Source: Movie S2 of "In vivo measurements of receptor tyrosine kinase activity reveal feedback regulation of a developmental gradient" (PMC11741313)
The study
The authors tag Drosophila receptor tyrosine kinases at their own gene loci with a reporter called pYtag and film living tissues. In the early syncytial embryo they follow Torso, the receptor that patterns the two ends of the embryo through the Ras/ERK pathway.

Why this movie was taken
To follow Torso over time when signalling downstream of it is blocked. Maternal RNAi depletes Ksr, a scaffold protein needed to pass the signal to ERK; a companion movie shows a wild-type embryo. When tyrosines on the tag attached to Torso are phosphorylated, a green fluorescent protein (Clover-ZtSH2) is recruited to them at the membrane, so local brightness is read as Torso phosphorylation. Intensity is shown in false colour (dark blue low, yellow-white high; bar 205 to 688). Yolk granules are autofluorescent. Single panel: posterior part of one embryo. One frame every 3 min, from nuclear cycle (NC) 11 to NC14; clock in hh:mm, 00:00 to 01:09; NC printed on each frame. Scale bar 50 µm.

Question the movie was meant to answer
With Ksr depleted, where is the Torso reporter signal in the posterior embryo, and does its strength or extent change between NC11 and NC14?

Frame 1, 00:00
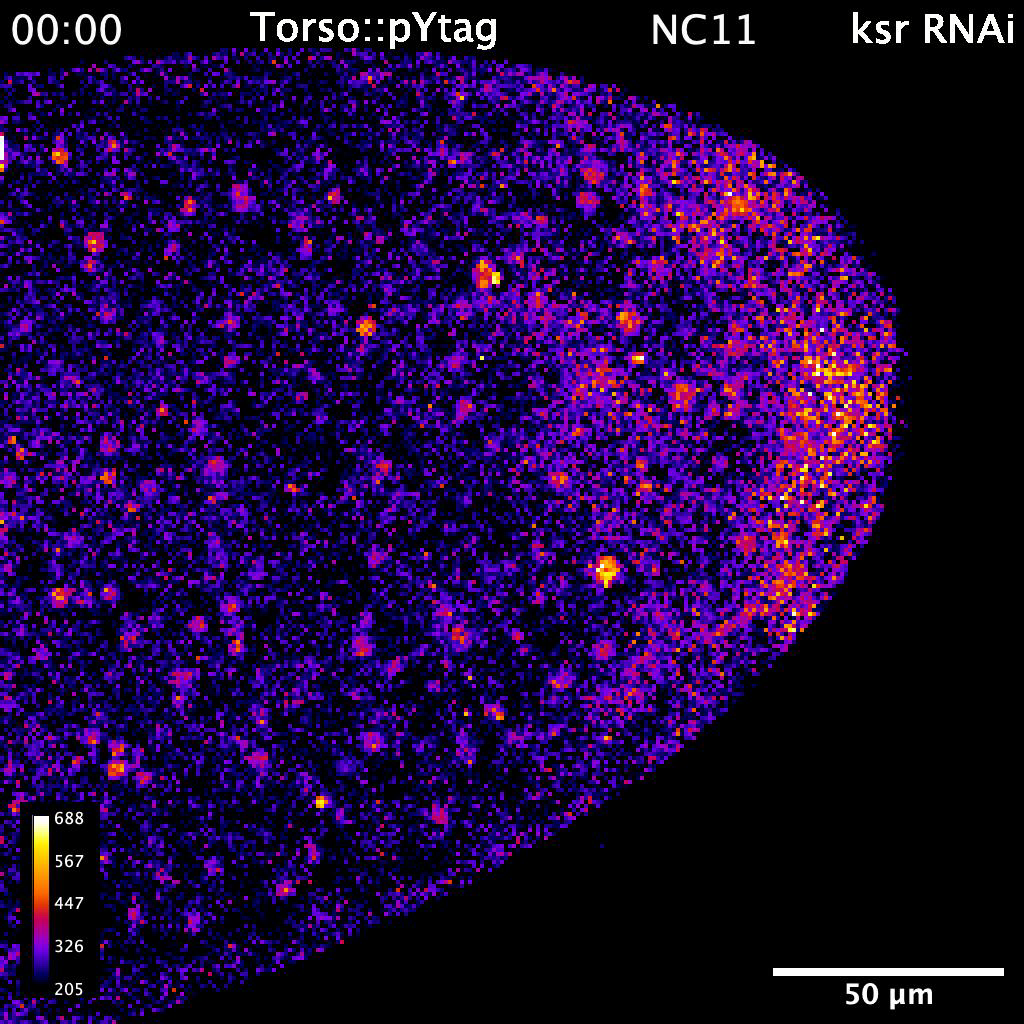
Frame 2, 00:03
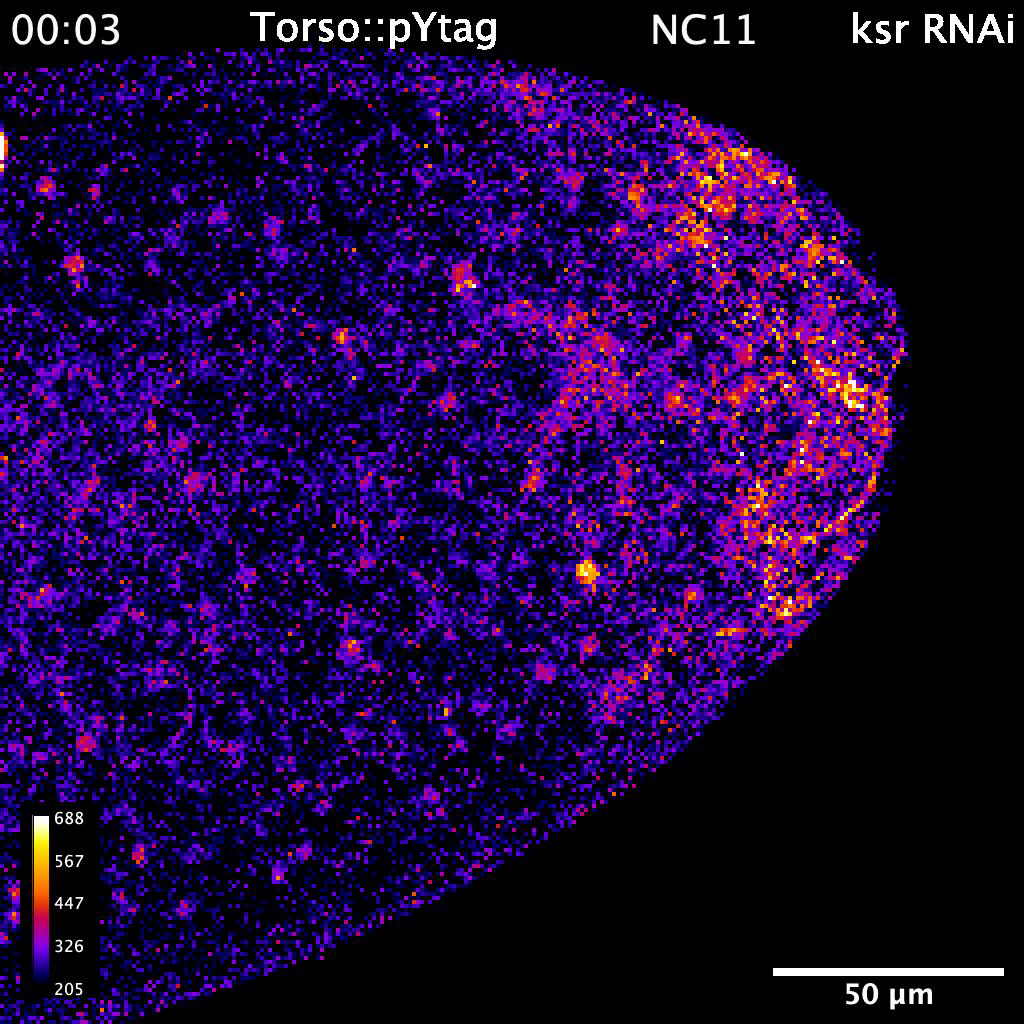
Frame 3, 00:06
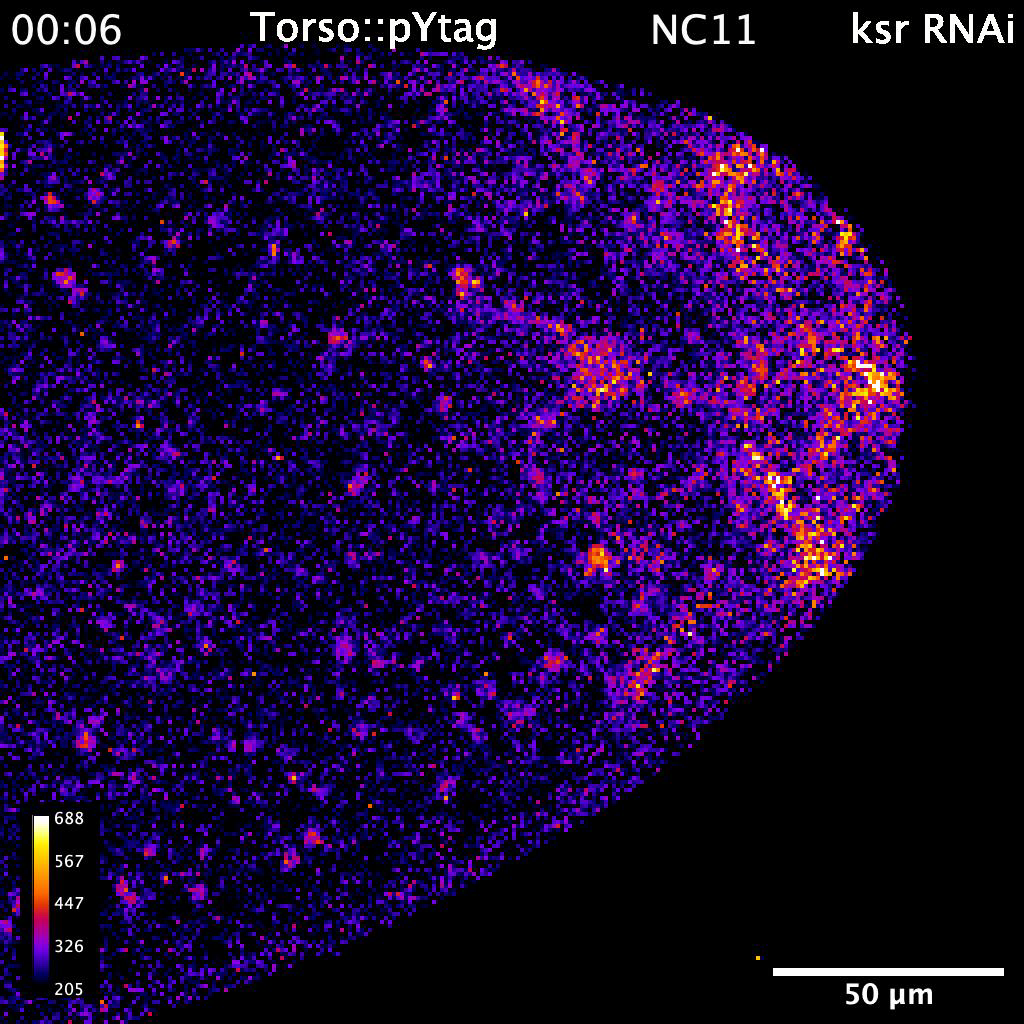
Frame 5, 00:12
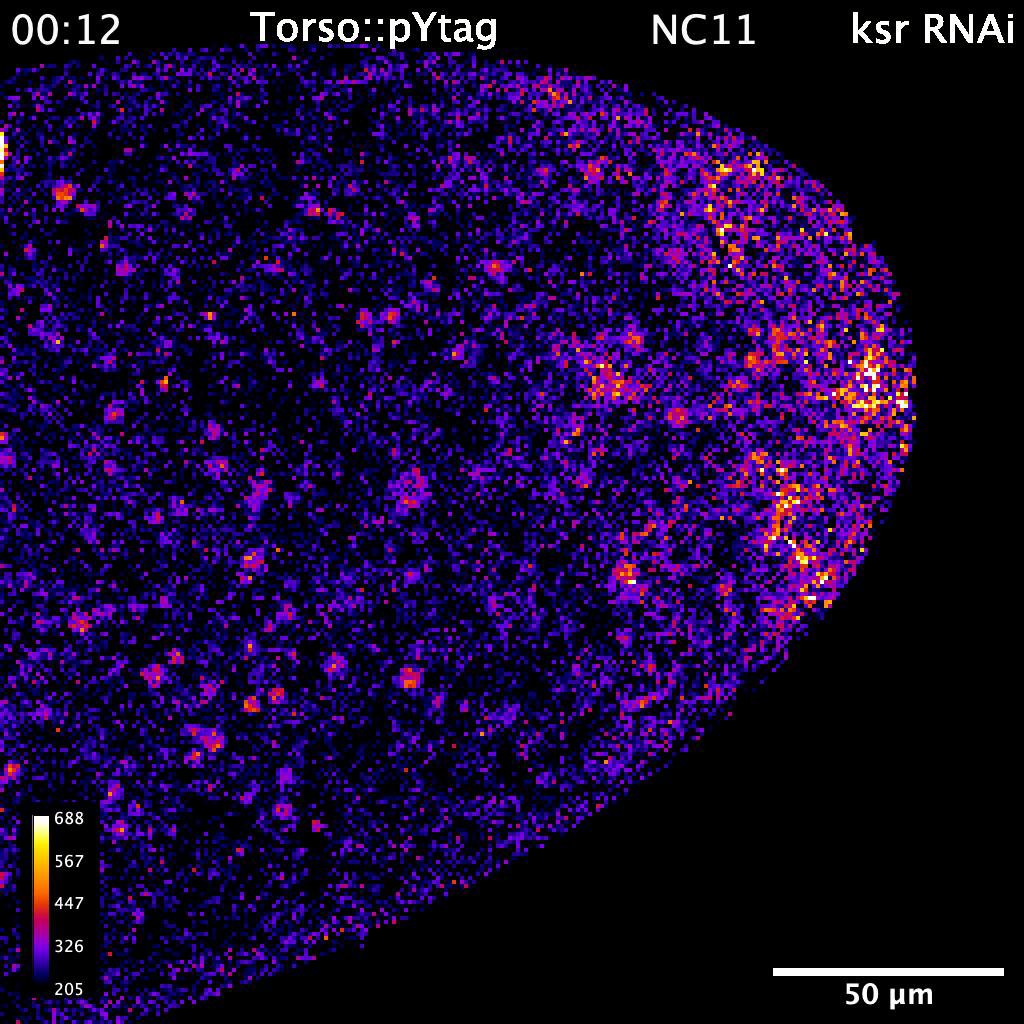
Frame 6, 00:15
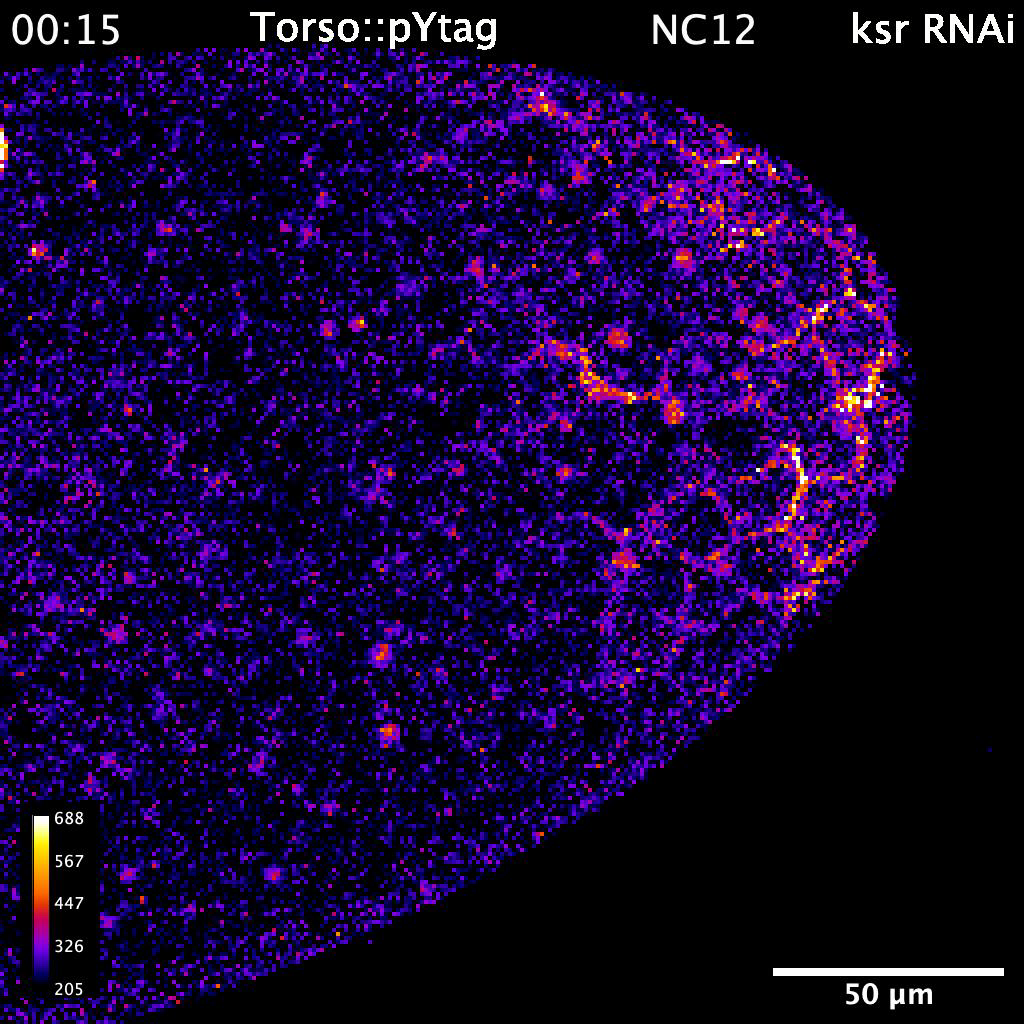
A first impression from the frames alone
A second reporter focus recurs inside the cap in every nuclear cycle. Seen: a hazy patch (NC11) becomes a sharp curved line (00:15-00:18), a hazy patch again (00:24), inner rings (00:27-00:42) and a filled-in cluster at the zone's inner edge (01:03-01:09). Its distance from the tip changes and its continuity is not proven, but the brightness profile repeatedly has two peaks instead of one decline. Inference: the plane may meet active cortex twice, or the true pole may be tilted toward the objective. Torso-poor pole cells could form the dim gap, because other work shows that pole cells degrade Torso. A lasting membrane or cytoplasmic structure is also possible.

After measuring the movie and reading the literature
Bright inner Torso spot recurs; cause unknown
In one fly embryo with the signalling scaffold Ksr depleted, a bright membrane patch inside the posterior pole cap reappears on the embryo's axis in all four nuclear cycles filmed, but it is one of several bright patches in a flattened picture of a curved surface, and whether it marks extra Torso activity, extra membrane or receptor, or viewing geometry cannot be told from the movie.

What could not be tested comes first. There is no z data, membrane, total-Torso or pole-cell marker, and only one Ksr-depleted movie, so neither the cause of the inner spot nor its dependence on Ksr can be decided.

Torso is active over the posterior end of the early fly embryo. The first reader saw a second bright spot inside that cap in every nuclear cycle. In this one embryo the spot recurs: after subtracting a smooth gradient, the largest local excess in the analysed sector lies on the axis in 4 of 4 cycles, at 68, 72, 62 and 46 µm from the tip. A narrow axial strip has the second peak at 68-76 µm in 9 of 9 NC11-12 frames.

The stronger claims do not hold. In single frames the axial spot is the brightest inner maximum in only 4 of 24. The two-peak profile mostly fades in an 80-µm strip and in ring averages. Comparable dips occur at three other angles, though not at the remaining seven. It is weak or replaced by ring walls in late NC13. Fine maps are retained from NC11 to NC12 (r 0.68), barely to NC13 (0.24), and not from NC13 to NC14 (-0.22), so one lasting object is unproven.

Wild type, one movie, lacks this axial spot as its main excess but has its own off-axis inner patch in 4 of 4 cycles, weak later and near the window edge. Strong axial dips are rarer there, 5/20 against 14/24 frames.

The images are maximum projections, so a single plane meeting cortex twice is ruled out as stated. Pole cells lack signal but lie at the tip, and rings fill the gap by NC13; they are unlikely, not excluded.

The likeliest account, about 60%, is ordinary cortical unevenness: a coarse membrane lattice, locally brighter, flattened by projection. Furrow deepening, known from PMC4359736, could turn haze into lines; this is inference. Chance alone is disfavoured, because the on-axis excess recurs and broad unevenness persists in both embryos. Local receptor or face-on membrane is a good rival: total Torso also forms filled patches (Fig. S3D). A lasting patch of true extra activity is about 10%.

The source paper, the nearest known work, shows one smooth mean polar peak in ten ksr RNAi embryos (Fig. 4C), no isolated axial spot in Fig. 4B, and jagged single profiles (Fig. S1B). It reports no such spot in the passages read. What is left as new is small: a recurring patch in one embryo.

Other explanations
Rough shares. (1) Local excess of receptor or membrane, or apical membrane seen face-on, rather than more phosphorylation: 20%. For: filled bright clusters of total Torso::sfGFP in NC13-14, some near the same place in both cycles (Fig. S3D); filled oval in ksr NC14 (Fig. 4B); weaker ring texture in the NC14 cluster. Against: those clusters are not at this place, and no total-Torso channel exists here. (2) A lasting patch of truly higher Torso phosphorylation: 10%. For: recurrence on the axis and the NC11-12 map. Against: no retention of the fine map NC13 to NC14, one embryo. (3) Pole cells form the gap: 4%. They lack signal (Fig. S1C), but sit at the tip outside the cap, and the WT dark crescent is at the tip; here the gap has rings in NC13. No pole-cell marker. (4) Autofluorescent yolk: 4%. Granules touch the focus in NC12; linear and ring shapes argue against it as sole cause. (5) One optical plane crossing active cortex twice: 2%, contradicted by the projection. A tilted pole altering projected brightness is part of the main explanation; the authors note unlevel mounting and poorly captured poles.

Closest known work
Nearest: PMC11741313 (source; passages and figures opened): same reporter and genotype; mean polar peak, jagged single profiles, patchy total Torso; no recurring inner focus. PMC12356409 (published version, passages opened): reporter and total Torso uniform over apical and lateral membrane without cytoplasmic puncta, which argues against a cytoplasmic body; poles limited by curvature; its figures were not opened. PMC4359736 (passages opened): furrow length over the nuclear cycle; not about Torso. PMC13390627 (passages opened): GCL removes Torso at the pole, a low-PIP3 domain; no inner focus. PMC10645513 (passages opened): cortical flows, cycles 4-6, smaller later; does not explain the movement here. PMC7843132: abstract only. Left as new: only the recurrence of an inner on-axis patch through four cycles in one embryo, cause unknown.

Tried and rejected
Could not be run: 3D surface unwrapping, membrane, total-Torso or pole-cell marker, mitotic staging, a second ksr RNAi movie. My earlier view that the two peaks are only line-sampling of chance lattice was tested and weakened: the axis carries the top residual in 4 of 4 cycles. The reader's single lasting focus was tested by map correlation: held for NC11-12, weak for NC12-13, failed for NC13-14. The brightest-pixel track jumps between neighbours, e.g. (589,393) to (716,330) from 00:24 to 00:27, and was not used for continuity. Row-block errors use few blocks and a peak chosen after looking, so they are not significance tests. Neighbouring pixels in the maps are smoothed and shifted nulls overlap, so a check-39 ranks are descriptive. Literature searches for patchy Torso activity found nothing closer than the source.

